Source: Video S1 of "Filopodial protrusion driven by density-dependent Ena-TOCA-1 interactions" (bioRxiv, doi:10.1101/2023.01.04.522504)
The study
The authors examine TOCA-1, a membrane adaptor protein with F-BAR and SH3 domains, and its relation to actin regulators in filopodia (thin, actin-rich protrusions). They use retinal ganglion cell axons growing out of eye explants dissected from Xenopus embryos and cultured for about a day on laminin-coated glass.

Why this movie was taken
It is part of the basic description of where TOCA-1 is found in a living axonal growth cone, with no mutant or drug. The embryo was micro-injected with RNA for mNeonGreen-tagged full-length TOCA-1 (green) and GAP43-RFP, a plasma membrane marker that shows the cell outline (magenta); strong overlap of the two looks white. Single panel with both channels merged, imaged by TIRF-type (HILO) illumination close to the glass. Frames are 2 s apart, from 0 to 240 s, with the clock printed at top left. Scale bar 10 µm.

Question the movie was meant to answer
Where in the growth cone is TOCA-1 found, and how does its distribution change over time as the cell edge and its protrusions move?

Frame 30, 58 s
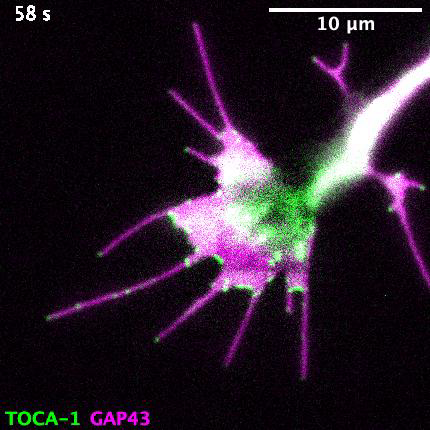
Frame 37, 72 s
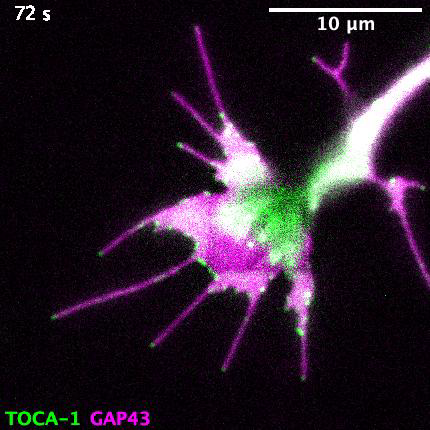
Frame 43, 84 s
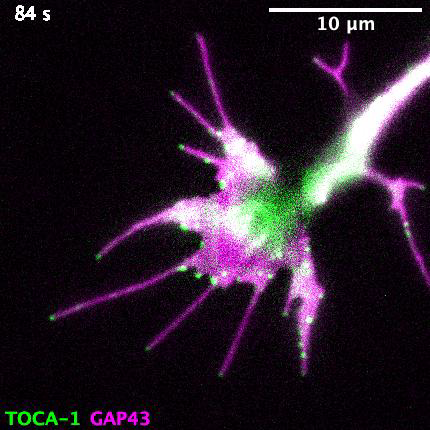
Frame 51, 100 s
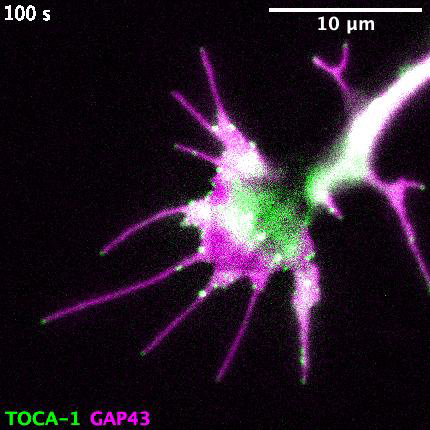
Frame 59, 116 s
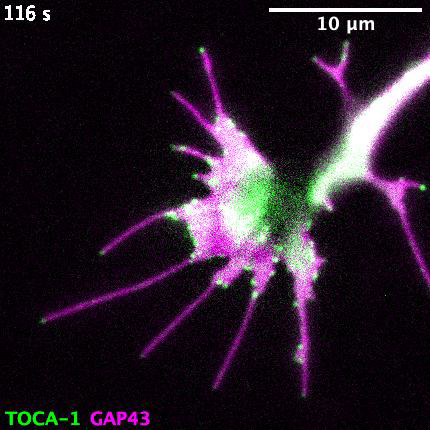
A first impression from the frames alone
A TOCA-1 band breaks into puncta and a second rank of puncta lies behind the edge, as if a protrusive site became an endocytic one. Frames: the TOCA-1 band at the notch (74 s) fragments by 82-84 s, and at 88 s there is a row at the edge plus a group of puncta well inside it as this webbing begins to withdraw. By 96 s the inner group is sparse. Note 8 measured one drifting inward at 0.07-0.08 µm/s. Established: related F-BAR proteins FBP17 and CIP4 form short-lived, Cdc42-dependent leading-edge patches in other cells that prime fast endophilin-mediated endocytosis. Inference: the same TOCA-1 pool could support protrusion while continuous and then help take up membrane when the veil fails, linking collapse to membrane recovery. Retrograde flow of dying actin patches is the main alternative.

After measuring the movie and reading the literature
Where the inner TOCA-1 dots start is unresolved
In one nerve growth cone, a line of the membrane protein TOCA-1 at the edge breaks into dots and two or three dots briefly travel inward next to it; none of the three could be followed back to the main part of that line, and inward-moving dots are already described by the authors.

This rests on one episode in one growth cone, and the decisive tests, a cargo or endocytic marker and an actin marker, do not exist in this movie. What can be tested is whether the inner dots come from the band, and that test is only partly conclusive.

The band is real. At the left lower notch TOCA-1 forms a nearly continuous rim at frames 38-40 while that edge advances. It is in separate dots by frames 42-43 and almost gone by frame 49. The notch keeps its area until frame 46, so the rim breaks before withdrawal there. Across the movie the rim is brightest where the edge gains area, but the relation is weak (r 0.24) and shrinking edges are also brighter than still ones.

The inner dots are real too. Two to three spots sit behind the edge of the adjoining webbing at frames 42-46, none at frames 37-40 and none or one by frames 48-49. They are about twice as bright as their surround.

Their origin is mostly unresolved. None of three inner tracks leads back to the main band. One appears beside a spot that had sat at a filopodium base since frame 34, while that spot persists, which looks like a split. The other two have no traceable parent. Of three band fragments at frame 40, two stay at the edge; the third is lost at frame 42, about 0.6 µm from that corner spot, and may have joined it. I therefore withdraw the stronger statement that the dots start well away from the band.

Uptake cannot be told from transport. Speeds are 0.16 and 0.085 µm/s, plus 0.12 from three frames. Published endocytic tubules (10 µm/min) match the first and actin flow (5-6 µm/min) the second. The membrane marker is 7-14% brighter at the dots. The authors' control shows almost no optical bleed-through in a similar dye pair, though colour leakage in the compressed video could still contribute. Inner-dot number shows no consistent relation to local area change, on few events.

None of three other movies shows the whole sequence, with a detector not matched for brightness.

The authors already report a retrograde flow of puncta, illustrate it in this same growth cone, count 34% of 107 puncta moving inward, and offer cluster splitting or a vesicle as explanations. What is left is one unreported episode of described behaviour. A switch from protrusion to uptake is not shown.

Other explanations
Endocytic carriers or membrane vesicles moving inward: about 35%. For: Xenopus spinal growth cones take up tubules near filopodium bases that move in at about 10 µm/min = 0.167 µm/s, close to A1; the TOCA family acts in endocytosis. GAP43 contrast is 1.14 (A1), 1.07 (A2), 1.07 (B) against 1.01-1.02 at random sites, and 1.16 over 161 inner detections in the movie. Fig. S2D reports almost no optical bleed-through for mNG with mScarlet, so optical leakage is a poor explanation. Against: green label text decodes with about 20/255 of red, and red contrast rises with green at slope 0.084, so video colour leakage could give some or all of it. No uptake marker.
Part of the band (its right end) feeds the corner spot and so the inner puncta: about 25%. For: fragment lost at frame 42 near the corner, converging line. Against: no continuous track through the 9 px gap.
Inner puncta as a sign of veil collapse: about 5%. Inner count against area change over 12 s gives r -0.21 to +0.20 at lags of ±12 s. Of 5 automatic inward tracks, area before birth fell by more than 15 px in 1, rose in 2 and was near flat in 2; too few for a firm negative.
Focus change or a dorsal fold lit by HILO: about 5%; not testable, though A1 (frames 41-47) and B stay discrete over 6 frames or more.

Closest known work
Source preprint (opened): same movie, same inward puncta, same splitting and vesicle ideas. Left as new: only this one unreported episode and its speeds.
PMC3337222 (passages opened), nearest outside paper: Xenopus spinal growth cones; dye-labelled endocytic tubules arising near a filopodium base move in at about 10 µm/min, and vesicle waves occur infrequently at lamellipodial margins. Same kind of place and speed as A1; has uptake markers, no TOCA-1.
PMC7319585 (passages opened): FEME review; FBP17/CIP4, with TOCA-1 redundant, prime leading-edge membrane; endophilin clusters last 5-15 s before dissolving without uptake.
PMC2921345 (passages opened): TOCA-1 with N-WASP makes motile vesicles at about 60 nm/s with actin comets, in overexpressing cells.
PMC6549137 (passages opened): CIP4 at protruding tips and FBP17 in tubules of cortical neurons; F-BAR proteins generally act in one process, not both.
PMC3281045 (passages opened): growth-cone retrograde actin flow, faster in the periphery; no absolute rate found in those passages.
PMC2670167 (Bu 2009) was not available.

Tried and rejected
Rejected: drift, repeated frames, saturation; noise. My own first claim, that the inner dots start well to the side of the band, is withdrawn: the band's right end comes within about 0.6 µm of the corner spot. My first notch kymograph crosses the middle of the notch and does not cover that end. Inner count against local retraction shows no consistent relation; the rim-signal measurement found the expected direction only weakly. The whole-movie tracker kept 5 inward tracks of 224 and missed B, so it gives no rate.

